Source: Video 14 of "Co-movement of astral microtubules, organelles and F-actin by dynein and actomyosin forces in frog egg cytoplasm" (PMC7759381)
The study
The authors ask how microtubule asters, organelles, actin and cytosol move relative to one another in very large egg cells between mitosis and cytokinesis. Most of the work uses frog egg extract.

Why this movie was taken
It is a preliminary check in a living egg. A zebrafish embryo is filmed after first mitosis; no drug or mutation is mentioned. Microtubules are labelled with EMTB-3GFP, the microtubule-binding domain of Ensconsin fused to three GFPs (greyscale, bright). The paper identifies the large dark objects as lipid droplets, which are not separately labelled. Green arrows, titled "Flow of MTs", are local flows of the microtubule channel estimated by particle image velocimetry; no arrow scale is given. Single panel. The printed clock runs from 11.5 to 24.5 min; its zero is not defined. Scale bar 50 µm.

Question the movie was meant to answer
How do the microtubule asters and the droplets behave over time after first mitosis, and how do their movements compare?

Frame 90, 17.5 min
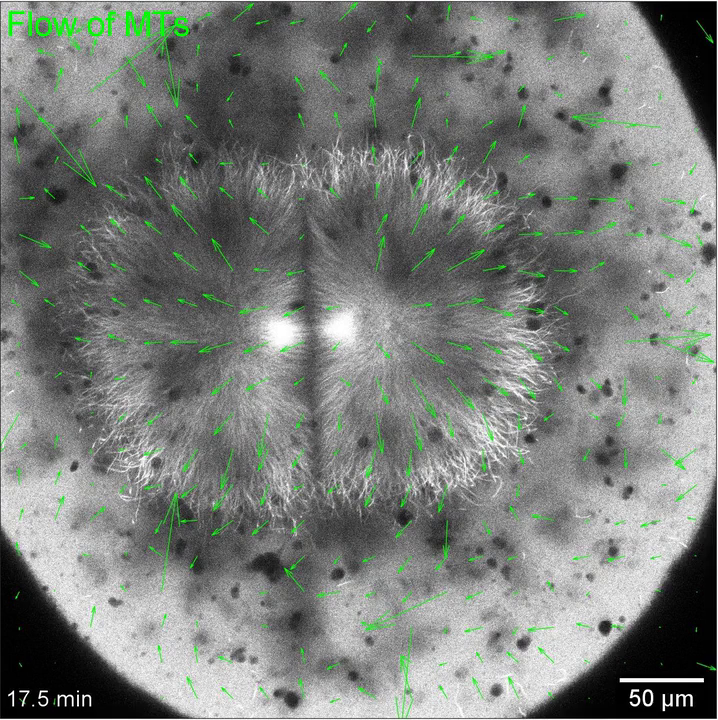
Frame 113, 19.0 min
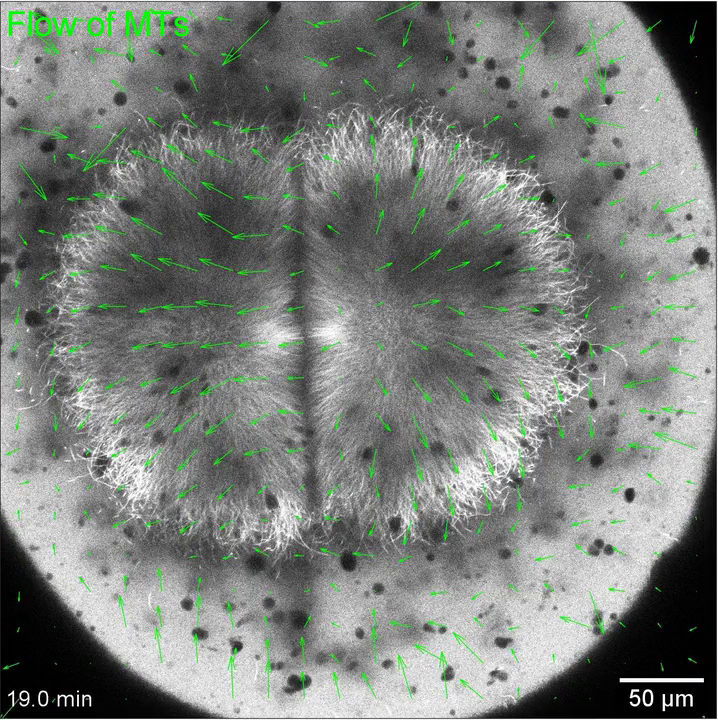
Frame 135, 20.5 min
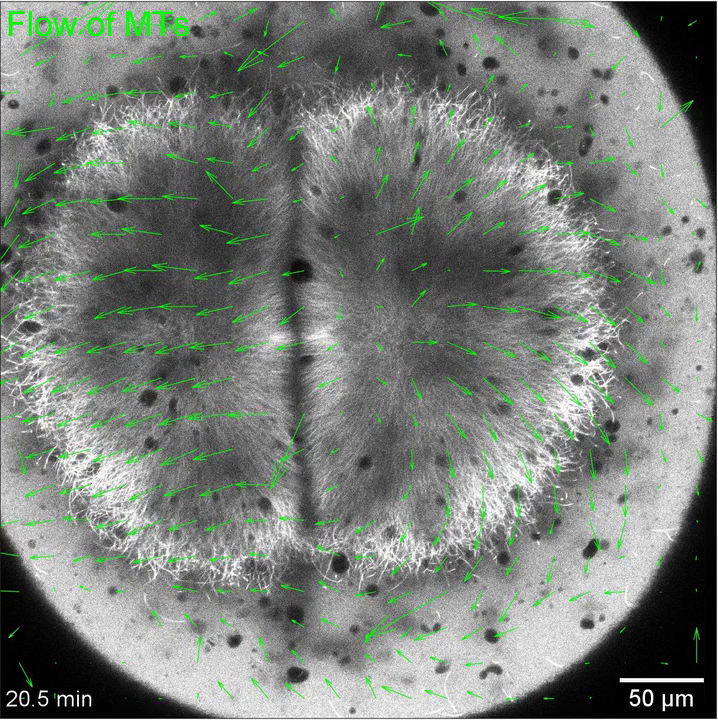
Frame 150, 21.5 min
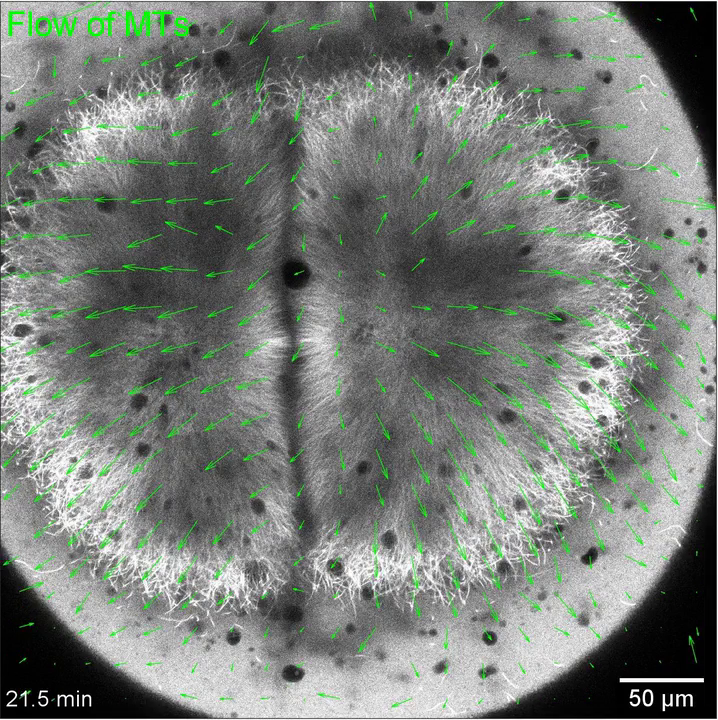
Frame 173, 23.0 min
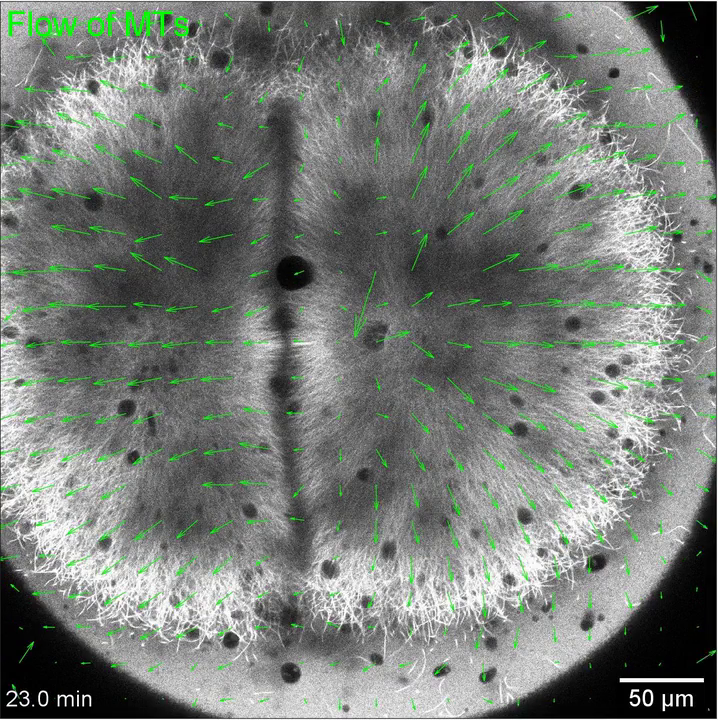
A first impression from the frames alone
Cytoplasm ahead of the asters reverses from inward to outward drift. Droplets beyond the rim drift inward at 17.5-19.0 min, fastest near the contracting surface. By 21.5-23.0 min those near the rim move outward, fastest beside the aster and fading with distance. The two gradients point to two different sources, first the surface and then the moving network, rather than one oscillating flow. Relaxation of the surface may help the outward phase, but the cell edge hardly moves during 21.5-23.0 min.

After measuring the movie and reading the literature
Cytoplasm ahead of growing asters reverses direction
In one dividing zebrafish egg, the cytoplasm between the growing microtubule asters and the lower right cell edge drifted inward while the edge drew in, then drifted outward after the edge stopped and the asters sped up.

The zebrafish egg in Video 14 has two moving boundaries after mitosis: the rim of the paired asters, growing outward, and the cell surface. Does cytoplasm between them turn from inward to outward drift, and does that reveal two sources? What drives either phase is untested: there is one embryo, one plane and no perturbation.

The turn itself is seen. The movie is 27 images held for several frames each; with the printed arrows masked I measured motion independently. Among droplets still ahead of the rim, 20 of 26 moved inward at 17.5-20 min and 13 of 13 moved outward at 21-23.5 min; four of five followed through both windows reversed. The lower right is clearest, 10 of 10 then 7 of 7. The lower left had only one late droplet, though texture motion there also turns outward. The upper right turned inward later, and 6 of its 9 early droplets were still moving outward.

In the lower right, inward drift is slowest at the rim (-0.3 µm/min) and fastest by the surface (-3.2), with the edge at -3.9. Later it is outward, fastest at the rim (+3.6) and slowest by the surface (+1.1), with the edge at +1.3. So the described gradients are right.

The reading needs amending. The network moves outward throughout, and in 2 of 3 sectors the slope across the gap keeps its sign while the point of zero drift moves out to the surface. Both drifts coexist at 19.5-20.5 min. This looks like one squeezed layer whose direction depends on a balance, and in the lower right the surface changed speed twice as much as the network did. Fading flow near an almost fixed wall would follow from any driver.

Several measurements go against even this account. Lower-left cytoplasm changed by 3.4 µm/min where the boundaries predict 0.9. Early edge expansion produced no matching drift, and the right-hand gap converges in-plane in both phases, so flow out of the plane is likely. Bulk circulation is not excluded. Dynein pull-in fits poorly, because the burst in Figure 7 sits at the periphery.

Extract without a surface gave no clean control: in Video 2 early inward motion is mixed with sample drift, although Figure 3D plots a similar change ahead of an aster.

The source text calls droplet movement before contact random. Nearest is Afonso 2025, network-driven flow in confined zebrafish cells; surface-driven flow is known in starfish oocytes. What remains new is their apparent meeting in one gap, in one embryo.

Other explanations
1. Cortical recoil alone drives the outward phase. For: lower-right edge goes from -3.9 to +1.3 µm/min. Against: near-rim cytoplasm at +3.6 outruns the edge and speed falls toward the edge. 0.1 as sole cause.
2. Bulk 3D circulation or bulk actomyosin contraction and relaxation carries cytoplasm, droplets and asters. For: in-plane convergence in both phases and no response to early edge expansion, failed lower-left arithmetic, known bulk actomyosin flows in fish and frog. Against: the aster interior never moved inward while the gap did. Not excluded, 0.35; may coexist with the main account.
3. Dynein pulls droplets inward onto the rim. For: Figure 7 shows an inward organelle burst at the aster periphery. Against: that burst sits at and behind the periphery, whereas inward drift here is slowest next to the rim and fastest by the surface. 0.05 for the wide drift.
4. Stage drift or focus change. Against: sectors facing different ways share sign, and individual droplets reverse. A small upward shift of the fitted cell centre may add to the lower edge's movement. 0.05.
5. Printed arrows or held frames. Arrows masked, unique frames used, mismatched pairs mostly rejected. Rejected.

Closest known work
Nearest: PMC11821524, Afonso 2025 (opened, passages). Same: zebrafish embryo flows that depend on astral microtubules and dynein, and change as microtubules approach the boundary. Differs: no inward-then-outward reversal in front of the rim, and no contracting surface, in the passages read. What is left as new: the coexisting opposite drifts in the gap and the outward shift of the point where they meet, in one embryo.
PMC6264906 (opened, passages): starfish oocyte flow is set by surface contraction and relaxation; no asters.
PMC13640693, 2026 preprint (opened, passages): bulk flows away from the midplane, myosin II powered in extract, same geometry in medaka; no surface-contraction phase in passages read.
PMC7759381 (source, opened): extract analogue in Figure 3D; no cell surface there.
PMC4650301 (opened, passages): zebrafish droplet recruitment depends on actomyosin; no radial reversal found. PMC12979205, PMC12916326 (opened, passages): asters partition and stiffen zebrafish cytoplasm; no such flow found. PMC5636809 (abstract opening only): surface contraction waves follow the cell cycle. Shamipour 2019 and Wühr 2010 did not come up in the searches and were not read.

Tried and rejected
Early edge expansion (11.5-14.5 min) as a test of surface driving: drift within 50 µm of the edge had medians of 0 to -1.1, with one bin's mean outward (+2.1); no support (whole-pixel matching could miss small drifts).
Regression of mid-gap speed on network and edge speed: r 0.73 lower right, 0.78 upper right, 0.41 lower left with a network coefficient of -0.06; cannot apportion cause.
Video 2 as a no-surface control: the left third moved toward the asters at 2-3 µm/min in the first minutes, but the whole field also drifted vertically at 2-5 µm/min, and automatic rim detection failed at early times. Texture suggests the inner columns were overtaken by the aster from about 11 min, so only the outermost column (+2.2 to about -6.6 µm/min) is likely ahead throughout. The reversal there is therefore not claimed.
Flow toward the midplane below the asters: about 2 µm/min on the right at 17.5-20.5 min, inconsistent on the left.

